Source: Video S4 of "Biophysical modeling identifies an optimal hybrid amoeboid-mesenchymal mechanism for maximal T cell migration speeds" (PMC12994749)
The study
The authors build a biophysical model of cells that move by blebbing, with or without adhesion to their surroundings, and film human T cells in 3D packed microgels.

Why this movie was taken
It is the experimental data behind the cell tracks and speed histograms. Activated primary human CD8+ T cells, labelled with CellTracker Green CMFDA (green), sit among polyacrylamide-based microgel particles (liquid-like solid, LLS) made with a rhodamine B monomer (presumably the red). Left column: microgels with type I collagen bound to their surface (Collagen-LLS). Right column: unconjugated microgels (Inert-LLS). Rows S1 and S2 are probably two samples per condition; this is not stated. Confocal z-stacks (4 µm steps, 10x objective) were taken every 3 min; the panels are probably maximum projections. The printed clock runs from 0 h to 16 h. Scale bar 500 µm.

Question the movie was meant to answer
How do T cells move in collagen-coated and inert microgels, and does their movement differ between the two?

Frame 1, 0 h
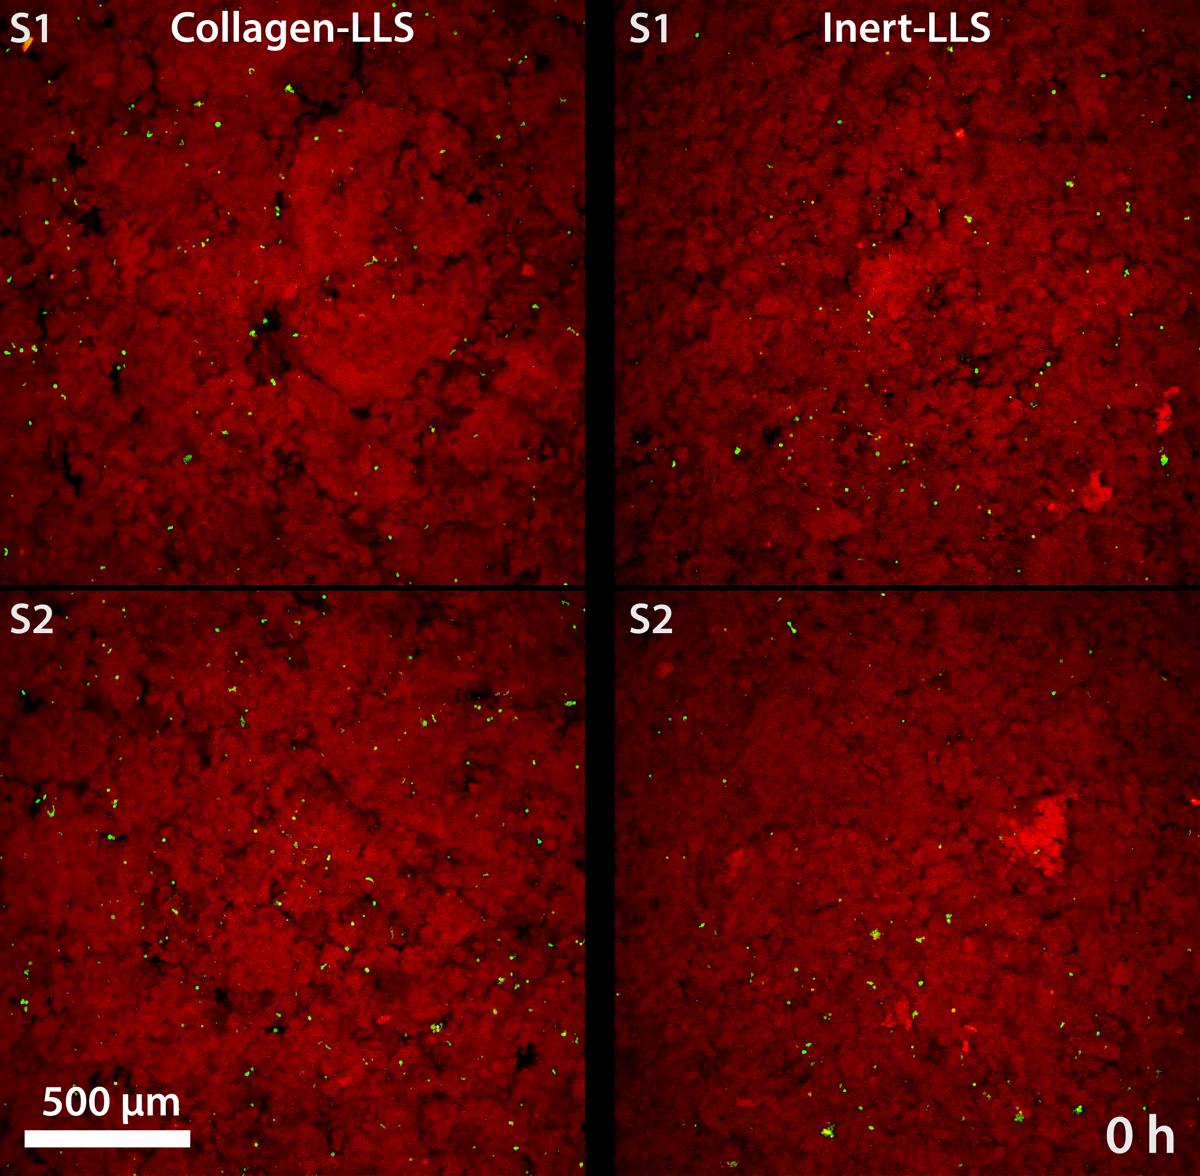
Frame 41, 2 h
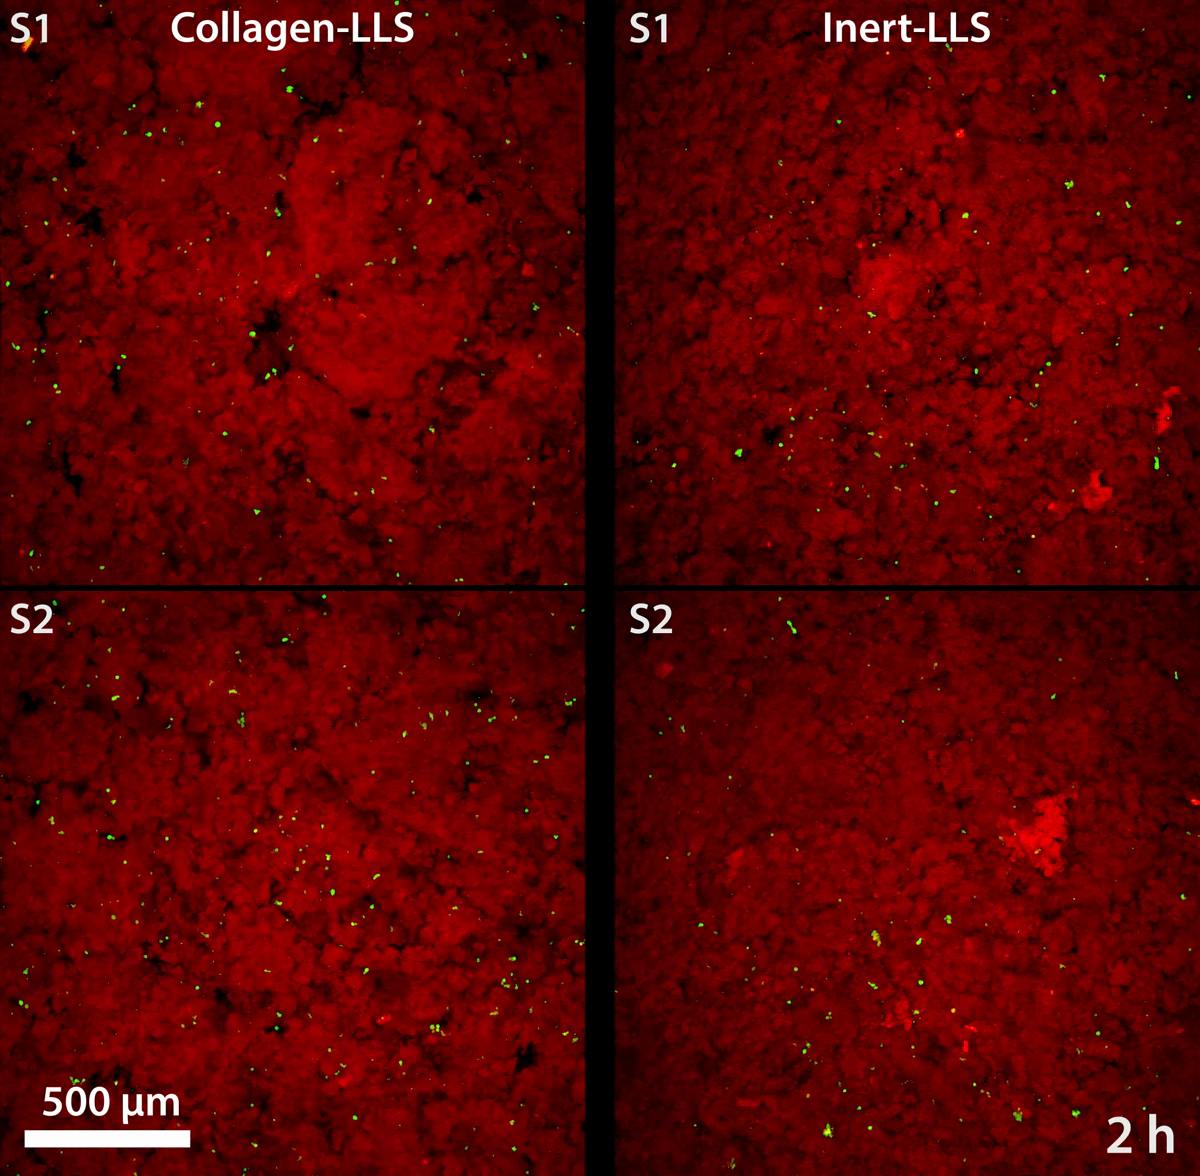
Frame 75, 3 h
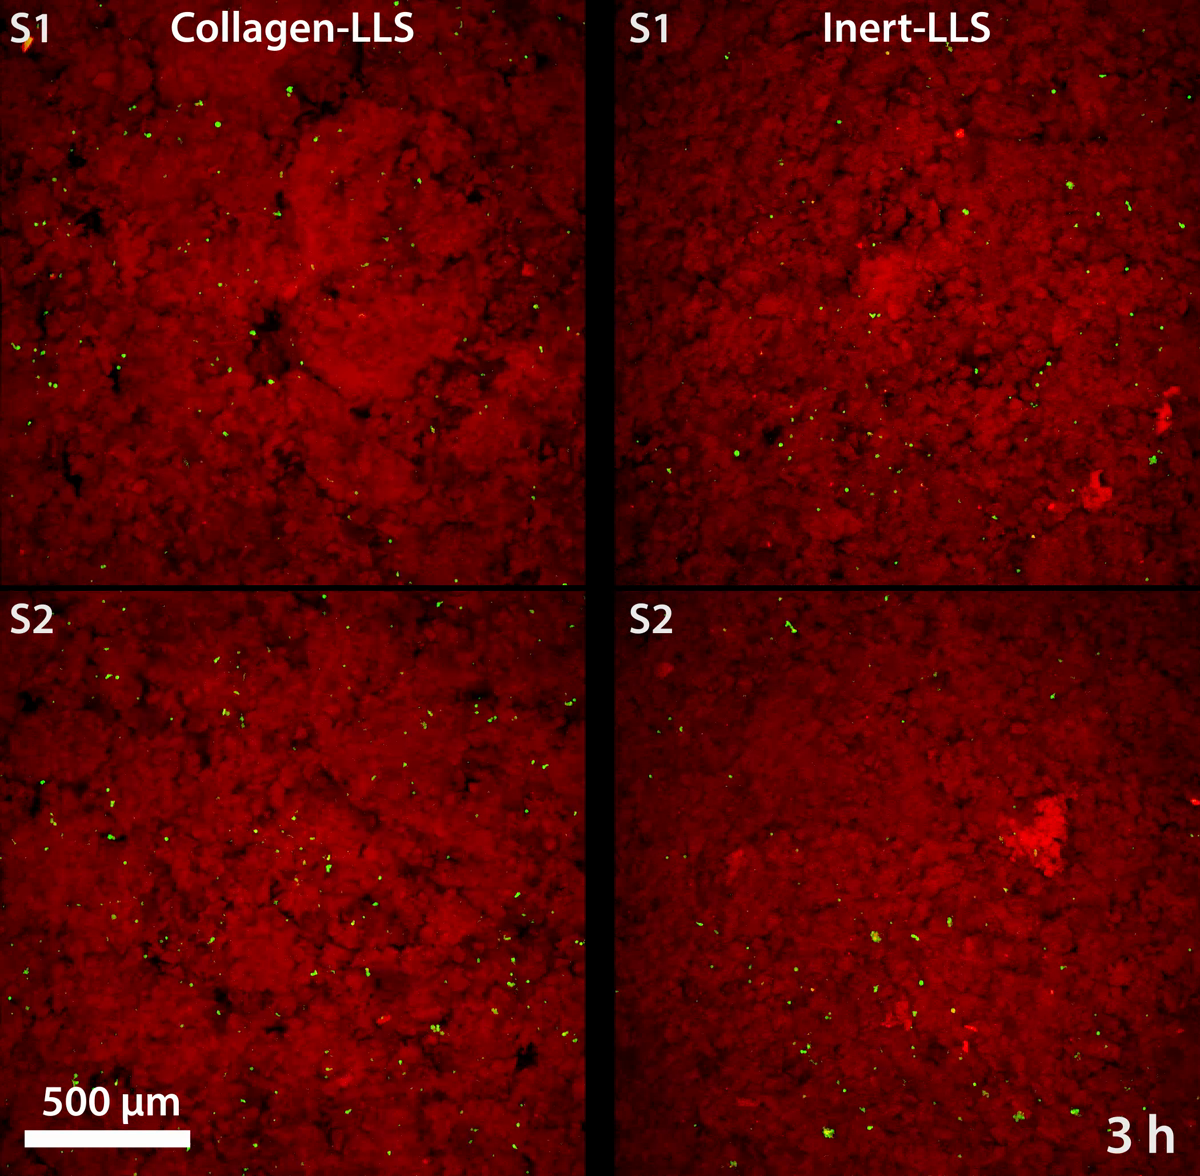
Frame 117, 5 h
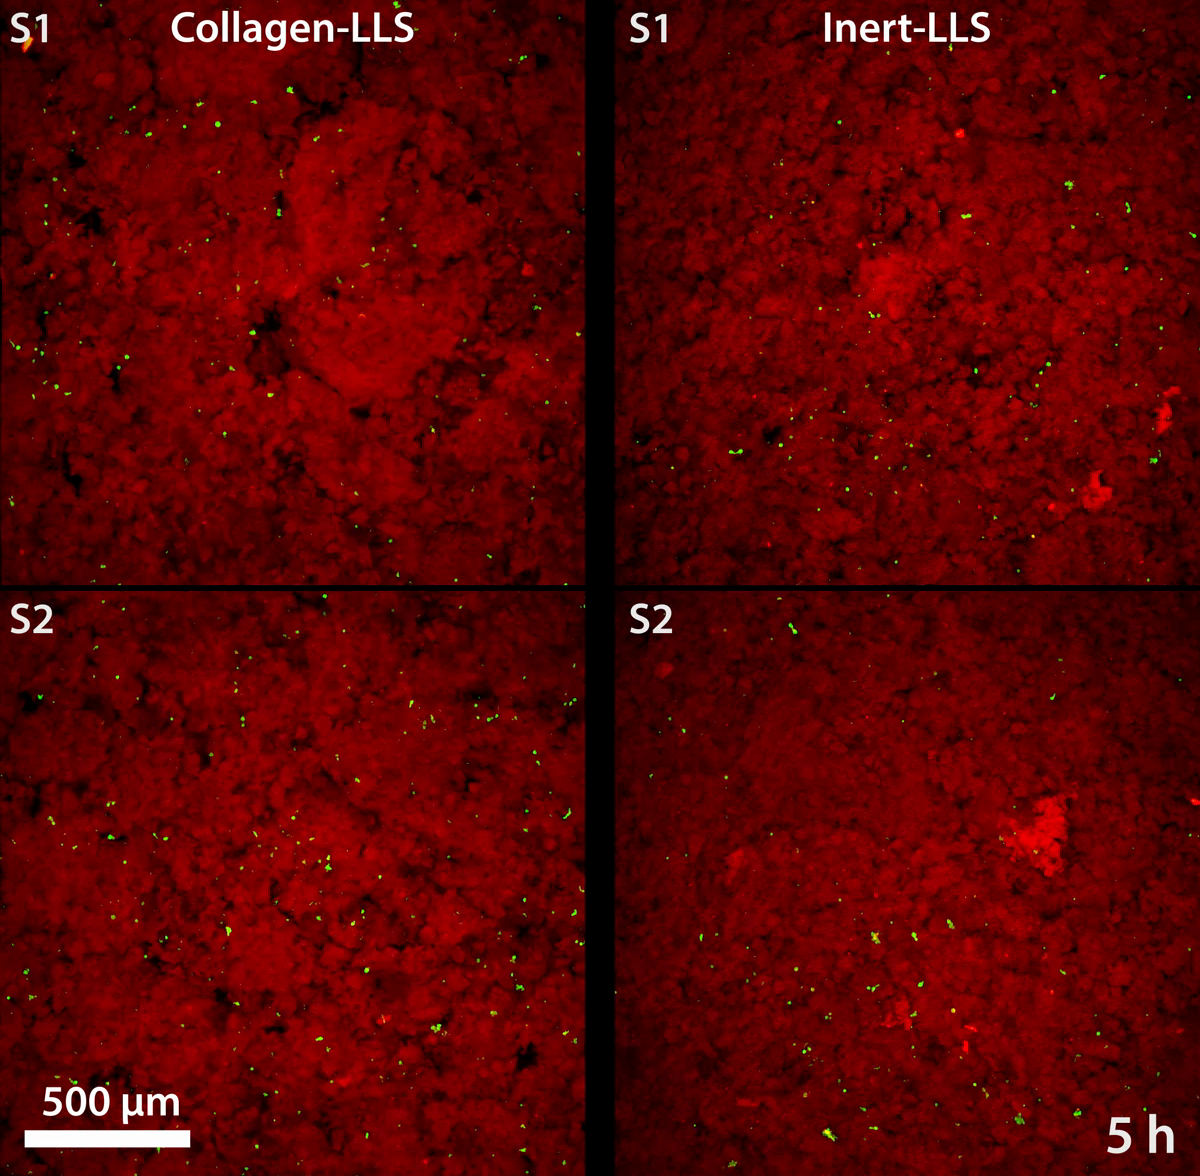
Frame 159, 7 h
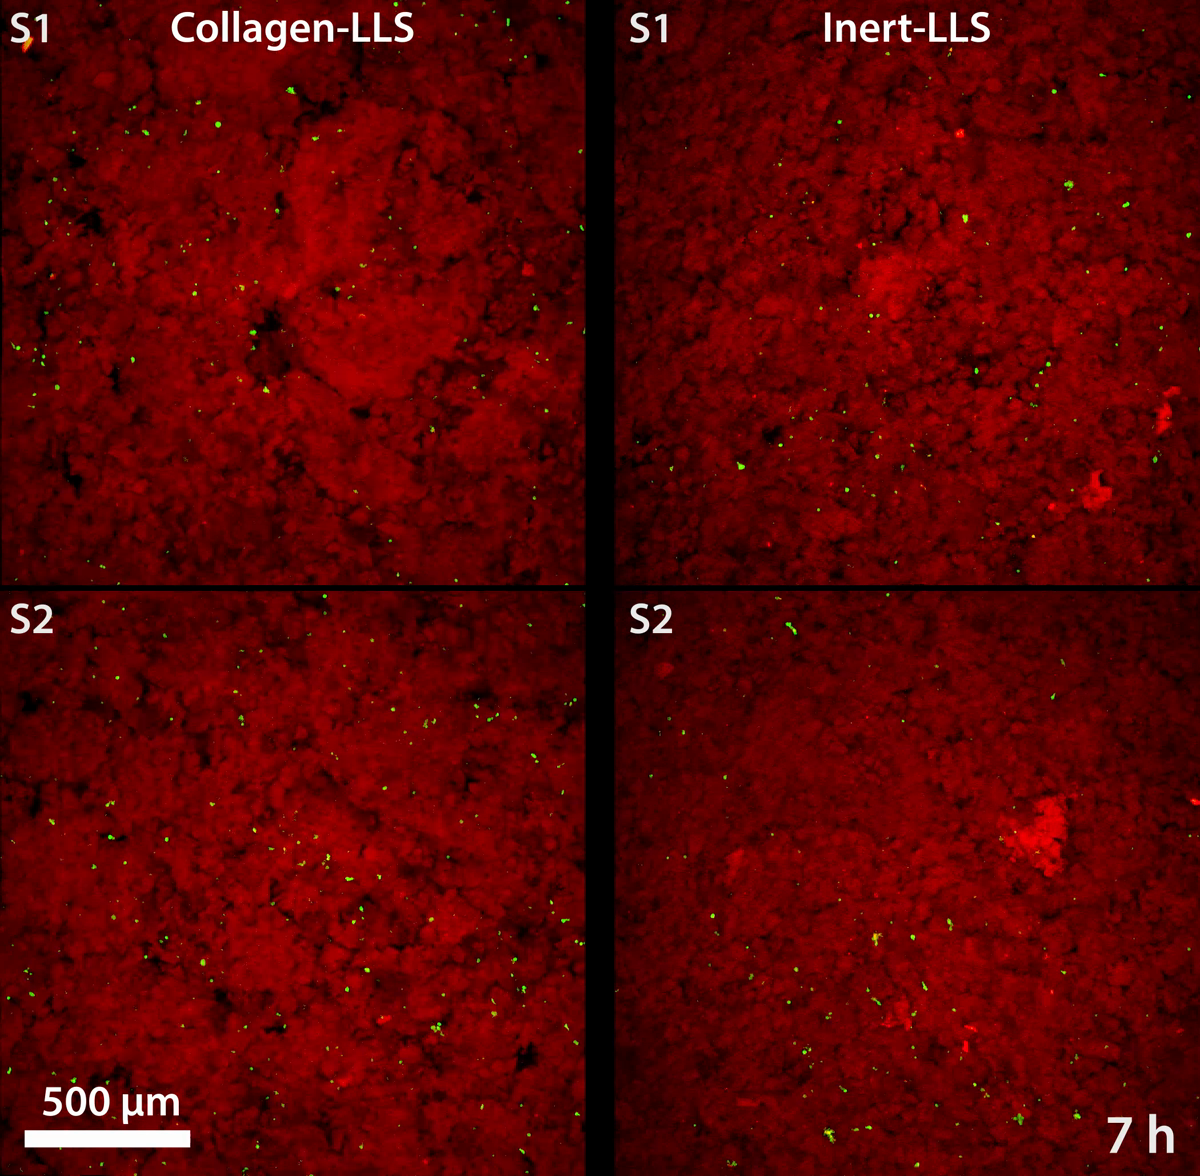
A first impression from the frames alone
Confinement alone barely supports travel: T cells need the collagen-coated bed for sustained migration. Seen: in each interval of about two hours, roughly 25-40 collagen cells shift more than 60 µm within an hour, against at most two in inert gel. The gap does not close in 16 h. Known: leukocytes in other 3D settings can move without integrins by bracing in confinement. Inference: these soft, yielding particles may not give enough bracing, so adhesion becomes limiting. This is the direct answer to the movie's question, and it runs against a simple 'confinement replaces adhesion' picture.

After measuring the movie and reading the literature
T cells travel far only in collagen-coated gel
In the four filmed fields, human T cells packed among soft gel particles covered long distances almost only when the particles carried collagen, and even there most cells stayed put; the source paper already reports and plots the difference.

What would decide the mechanism is missing: no integrin block, non-adhesive coating, stiffness or pore series, or viability stain, and only two fields per gel. The observation itself is strong. Summed over time, both collagen fields fill with looping paths; both inert fields hold spots and small smudges. Tracking finds 320 of 3,344 collagen segments shifting more than 60 µm within an hour, against 5 of 1,617 in inert gel, at a similar contrast in every two-hour bin. A count without tracking agrees, about 0.30-0.33 of spots leaving their place in an hour against 0.14, though part of both is detection flicker. Mean squared displacement at one hour is 374 and 530 against 36 and 54 µm². The gel does not drift, and collagen movers inserted into the inert data are recovered.

The reader's wording needs narrowing. 25-40 per interval fits one collagen field and counts fragments; at a given moment about 2 of 107 and 6 of 160 spots go on to shift 60 µm in the next hour. The median cell moves about 2 µm net per hour in either gel, and 15-18% of collagen cell-time is spent moving. Fast cells split into many tracks, so track counts exaggerate how general migration is.

The two single-cell films, one cell each, agree. The inert cell reshapes for two hours, wanders up to 1.7 diameters and ends 0.6 from its start, so that cell at least is alive and not stuck. The other, matched through Figure 6E to collagen, leaves the view.

Loss of grip on slippery particles is the likeliest cause, but inferred. Against certainty: the collagen fields have more void, 0.031 and 0.023 against 0.016 and 0.004, though void does not rank motility, and inert gel has more frozen tracks. A review reports that blocking several integrins did not slow T cells in fibrous collagen, so need for collagen is not need for integrins. That the particles yield too much to brace against is untested; the authors cite negligible friction. Confinement alone was never isolated, and adhesion-free movement is reported to need cell-sized structure and to fail between smooth plates, so nothing is overturned.

The paper states the result in its abstract, plots it from this movie in Figure 6C-D and draws it in the graphical abstract; the same gels gave the same dependence for glioblastoma. A real and already published result, scored low.

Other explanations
1) Poorer viability in inert gel. For: more long tracks frozen (range <12 µm): 43/94 and 34/102 versus 31/114 and 40/171; no stain mentioned in text read; spots fall 106→82 in I2, though also 213→181 in C2. Against: 40/94 and 52/102 inert tracks wobble 12-40 µm and 11 and 16 exceed 40 µm; the filmed inert cell is active. 0.1 as main cause; contribution not excluded.
2) Packing or pore size. For: locally normalised void fraction is higher in collagen: 0.031 (C1), 0.023 (C2) versus 0.016 (I1), 0.004 (I2), stable in time; in C2 versus I1 the gap is small. Against: voids do not rank motility, since C1 has more void but moves less than C2, and C2 is near I1 in void yet has 196 versus 2 mover segments; movers are not consistently in darker places (red percentile moving versus stationary: C1 0.47/0.46, C2 0.52/0.46, I1 0.42/0.54, I2 0.54/0.55; I1 does lean that way). Projection limits both. 0.12 as main cause.
3) Collagen as a signal (haptokinesis, costimulation, survival) rather than grip. Cannot be separated; 0.2.
4) Reader's mechanism, particles too soft to brace against. Untested. In the one inert close-up the matrix image barely changes (correlation 0.97-0.98), which gives no sign of large yielding but cannot see small ones. The authors cite negligible friction instead. 0.1.
5) Tracking, drift or density artefact. Rejected by; under 0.03.

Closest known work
Nearest: PMC12994749 (opened), same data and same finding; what remains is only a re-weighting (most collagen cell-time is stationary).
PMC10008099 (opened, passages): COL1-LLS versus inert LLS with glioblastoma spheroids; collagen allows invasion. Different cell type and spheroid, not single T cells.
PMC2276041 (opened, passages): review reporting that antibodies to β1, β2, β3 and αv together did not reduce the number of moving T cells or their speed in 3D collagen. Also 3D collagen, but receptors blocked rather than ligand removed, and fibres rather than slippery particles; the main reason not to read collagen need as integrin need.
PMC10457269 (opened, passages): modelling paper summarising that adhesion-free leukocyte movement needs cell-sized structure and fails between smooth flat plates.
PMC9221866 (opened, passages): review on CAR T locomotion; no inert-collagen test in passages read.
PMC10557721 (opened, passages): T cells switching amoeboid and adhesive modes; no microgels in passages read.
PMC11257493 (preprint): not available.

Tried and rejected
Drift, repeated frames, loss of signal. Gate dependence and tracker blindness in inert gel. Brightness mismatch. Detection flicker: real, it inflates the vacated fraction, but the gap remains. Pore size as sole cause: confounded in direction but does not rank motility. My earlier wording that the inert cell stays in its pocket was too strong and is replaced by its measured excursion. Spot-area values for C2 in a check were NaN and unused. Collagen close-up displacement unmeasured because the view rotates. Searches without a closer hit: checks.

